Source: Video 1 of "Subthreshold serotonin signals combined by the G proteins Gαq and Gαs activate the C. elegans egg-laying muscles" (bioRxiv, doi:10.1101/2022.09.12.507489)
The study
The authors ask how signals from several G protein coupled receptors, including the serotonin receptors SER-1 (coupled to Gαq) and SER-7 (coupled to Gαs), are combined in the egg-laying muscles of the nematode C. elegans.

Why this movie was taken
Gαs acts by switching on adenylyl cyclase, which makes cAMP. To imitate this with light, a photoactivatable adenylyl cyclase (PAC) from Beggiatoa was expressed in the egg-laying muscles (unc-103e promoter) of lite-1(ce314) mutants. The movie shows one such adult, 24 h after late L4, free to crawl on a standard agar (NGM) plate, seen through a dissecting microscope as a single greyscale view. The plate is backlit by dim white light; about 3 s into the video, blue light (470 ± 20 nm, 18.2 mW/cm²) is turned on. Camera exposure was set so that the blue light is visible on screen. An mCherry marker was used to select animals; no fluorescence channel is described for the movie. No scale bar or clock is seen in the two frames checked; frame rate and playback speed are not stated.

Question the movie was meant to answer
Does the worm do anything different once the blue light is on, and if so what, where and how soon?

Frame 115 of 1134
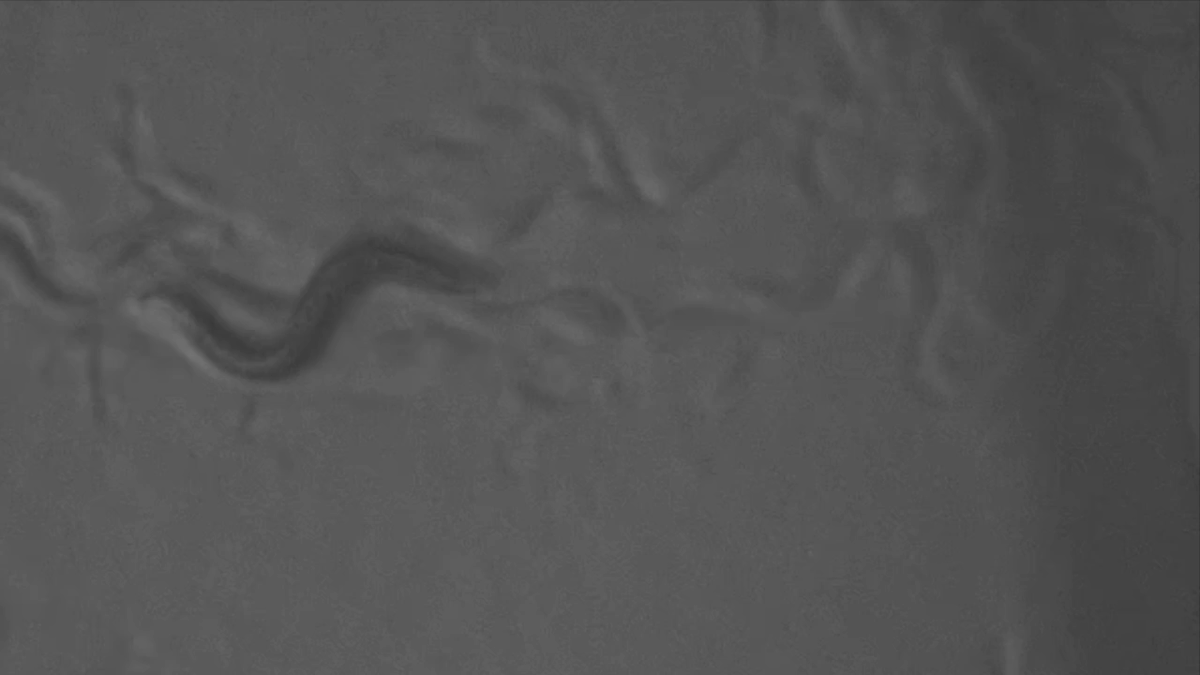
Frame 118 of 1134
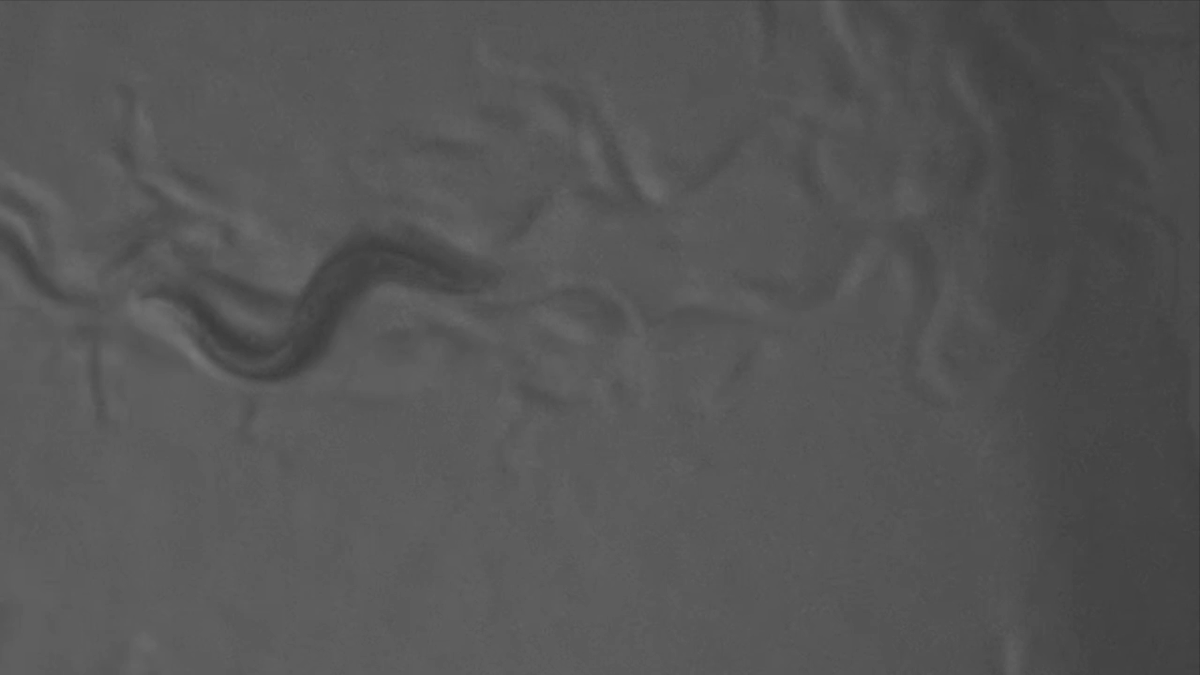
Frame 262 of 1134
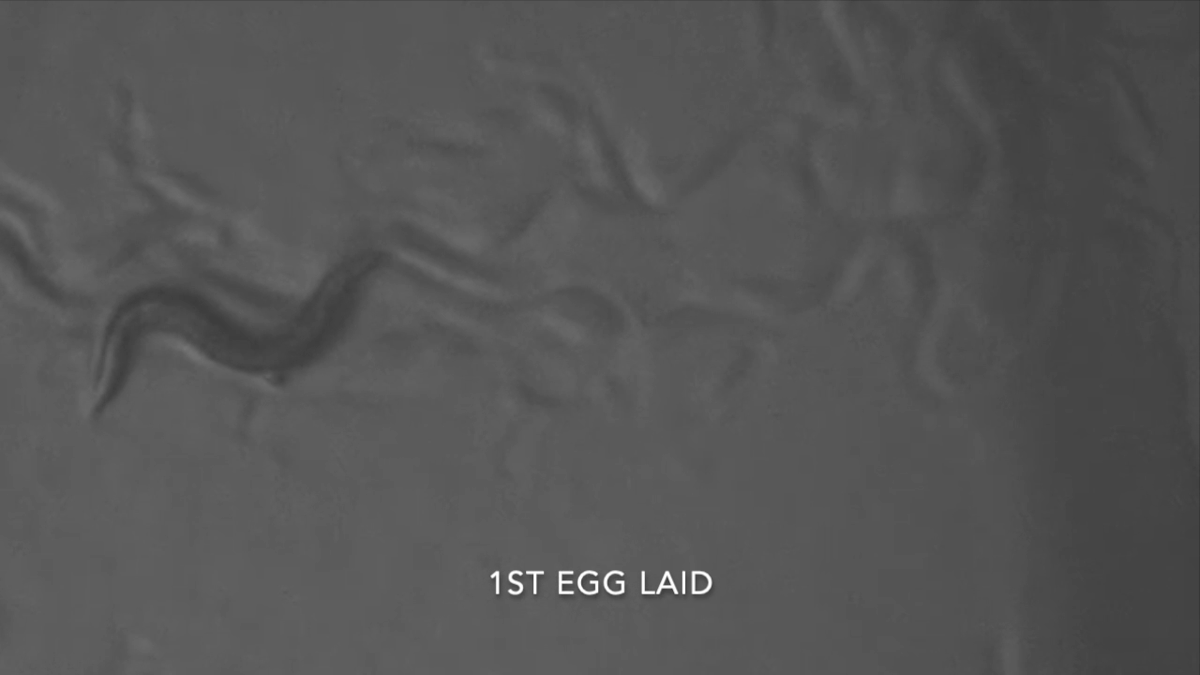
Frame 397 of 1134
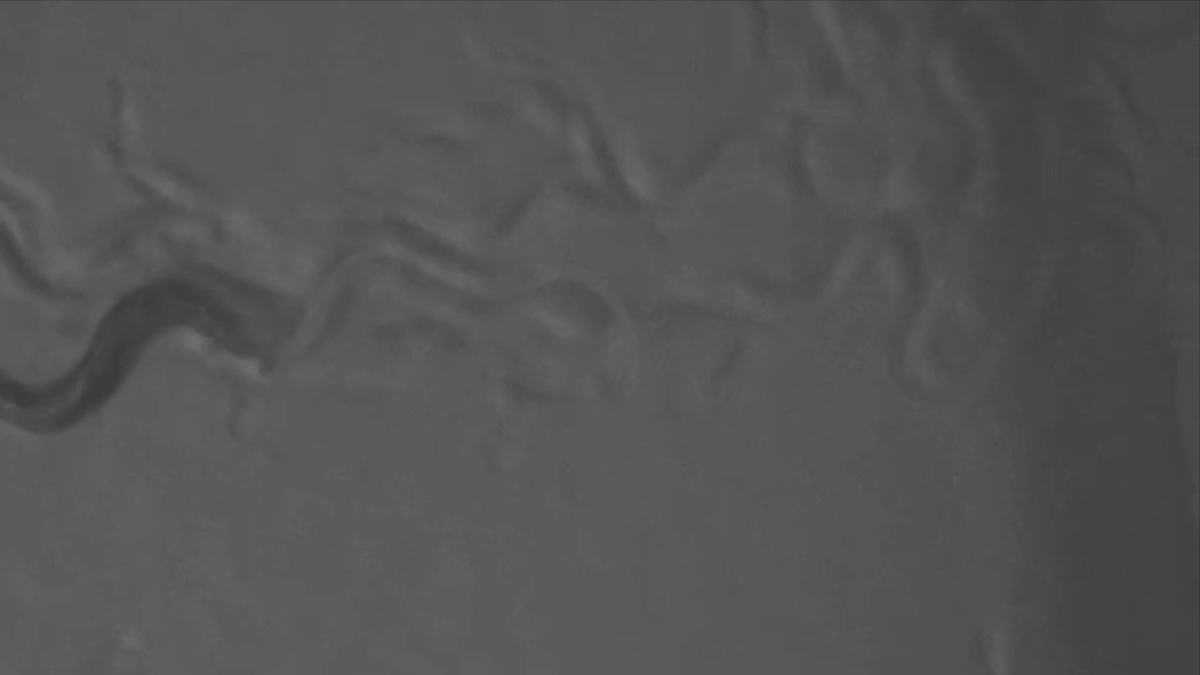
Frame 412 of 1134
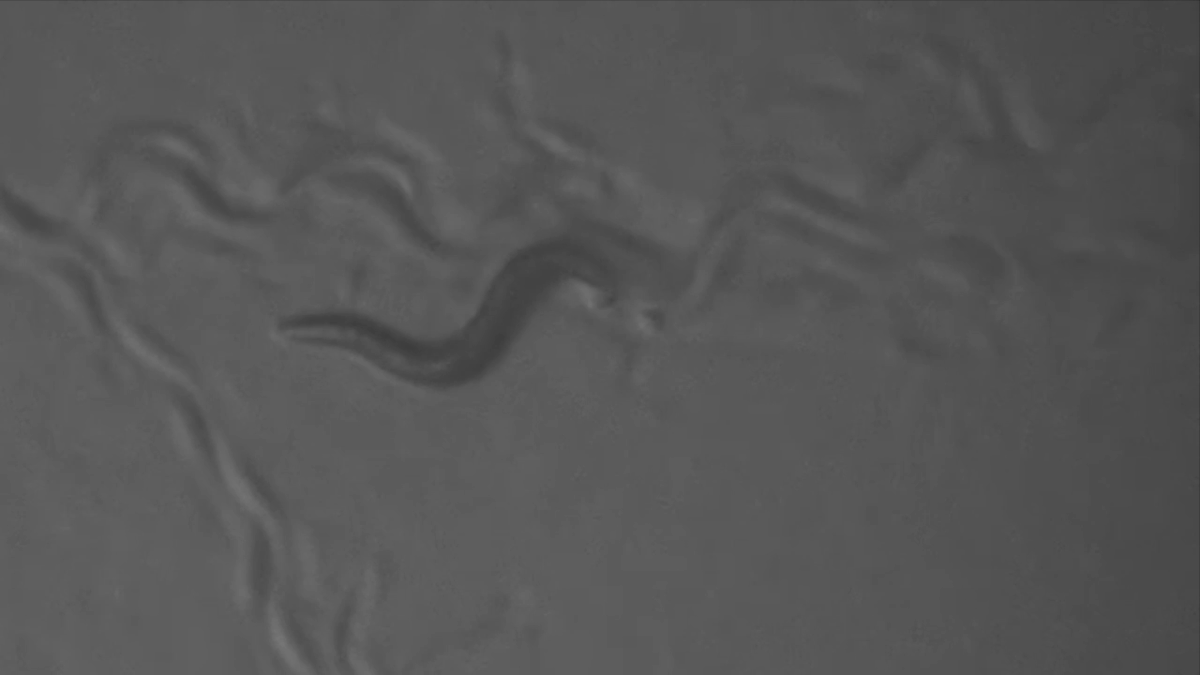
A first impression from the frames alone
Switching on the cyclase in the egg-laying muscles is followed by six eggs, where none was seen in the dark baseline. Frames: no egg is seen through frame 112, the plate brightens by 115, and eggs follow at about 249, 337, 479, 595, 759 and 1053. Inference: raising cAMP in the muscle, as the Gαs branch would, may be enough to drive laying without receptor activation. This is the strongest result in the movie. The baseline is only about 112 frames, shorter than the 135-frame lag to egg one, the HSN neurons are intact, and this is one animal, so a dense natural bout remains possible.

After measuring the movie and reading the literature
Light-driven cAMP in egg-laying muscles triggers egg laying
After blue light switched on a cAMP-making enzyme in its egg-laying muscles, this one worm laid six eggs in about half a minute; this is what the authors report, with many-worm controls in their Figure 7C.

What cannot be tested comes first. The movie is one worm with a dark baseline under four seconds (at an assumed 30 frames per second). Neither it nor Figure 7C includes cyclase worms kept dark, worms without HSN neurons or serotonin receptors, or a cAMP measurement. So 'without receptor activation' stays untested.

Egg laying in C. elegans comes in bouts. Serotonin acts on the egg-laying muscles through a Gq-coupled and a Gs-coupled receptor; Gs makes cAMP. The movie asks whether cAMP made by light in those muscles brings eggs out.

The observation is right. The plate brightens between frames 113 and 115. No egg is seen in the dark. Six of six claimed eggs then appear at the ventral mid-body, at frames 249, 337, 479, 595, 759 and 1053, each exit site darkening within one or two kept frames. One measurement was weaker than hoped: in a blind scan, head movements give steps as large as eggs 1, 2 and 4. Position separates them: the largest dark-phase steps all lie at the head, and an egg-sized step pasted elsewhere in the dark frames was found three times of three. Large frame jumps are stage re-centring. The lag to the first egg is about 4.5 s and the sixth comes near 31 s; the legend says 5 and 29.

That the cyclase and light drove laying is well supported, mainly by the paper's own control. In Figure 7C, 37 of 49 cyclase worms laid during one minute of light against 3 of 41 empty-vector worms (p about 2e-11). Against it, 12 of 49 failed to respond, and the text's 'unable to lay' for controls is slightly too strong. A natural bout would start in so short a window about 0.4% of the time, using the published onset constant.

This is the authors' stated finding: legend, Results, Figure 7C and Discussion, placed in the model of Figure 9. The nearest independent result opened is HSN channelrhodopsin, with five eggs in a 30 s pulse (PMC5142809), which drives the neuron instead of the muscle.

One by-product: Figure 7C dots lie at one-third steps of the 7-unit ticks, which whole eggs cannot do. The ticks probably should read 3, 6, 9, giving a mean of 2.2 eggs rather than about 5 (inference). The conclusion stands, but this six-egg worm would be among the top 5 of 49.

Verdict: real, already reported, low novelty. Next test: the cyclase in HSN-less and serotonin/NLP-3-deficient worms, with a dark control.

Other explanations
1. Spontaneous bout coinciding with light. FOR: short baseline, one chosen animal. AGAINST: about 0.4% chance of onset within 4.5 s given a 20 min onset constant (ignores selection of a showpiece video and assumes wild-type timing); Fig 7C 37/49 v 3/41. About 3%.
2. Light or heat alone. FOR: 3 of 41 controls laid. AGAINST: 38 of 41 did not, same light, lite-1. About 2%.
3. Dark PAC activity or stored eggs prime the worm. FOR: soluble bPAC may have dark activity (PMC8522238 abstract, not opened); no dark-PAC group. AGAINST: does not by itself time eggs to within seconds of light. About 2% as sole cause; possible contributor.
4. Editing artefact or uncovered old eggs. AGAINST: abrupt appearance, posture continuous across stage moves. Under 1%.
5. cAMP only amplifies ongoing neural drive. Not a rival to PAC as trigger but to 'sufficient without receptors'; untested, about 30%.

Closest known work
Nearest: the source preprint 10.1101/2022.09.12.507489 (opened): same experiment and result. Nothing is left as new except exact event frames and the Fig 7C axis remark.
PMC5142809 (opened, passages): nearest independent result. ChR2 in HSN, lite-1, five eggs during a 30 s pulse; same burst and timescale, but the neuron is driven, not muscle cAMP. VC activation did not drive laying.
PMC2887794 (opened, passages): natural bouts, about 20 s within and about 20 min between; no manipulation.
Not opened, abstract openings only: PMC7444582 (GSA-1/PKA in spermatheca contractility), PMC6363226 (serotonin and NLP-3 from HSN), PMC8522238 (bPAC speed and dark activity).

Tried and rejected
Splices or repeats: jumps are stage moves. Captions as event times: the first precedes its egg. Frame rate from the legend: figures disagree. Step detection as sole evidence: head movement gives steps as large as eggs 1, 2 and 4, so it failed as a stand-alone detector; position and inspection were needed. Two title searches for a journal version and two for earlier PAC egg laying found none in the open set.

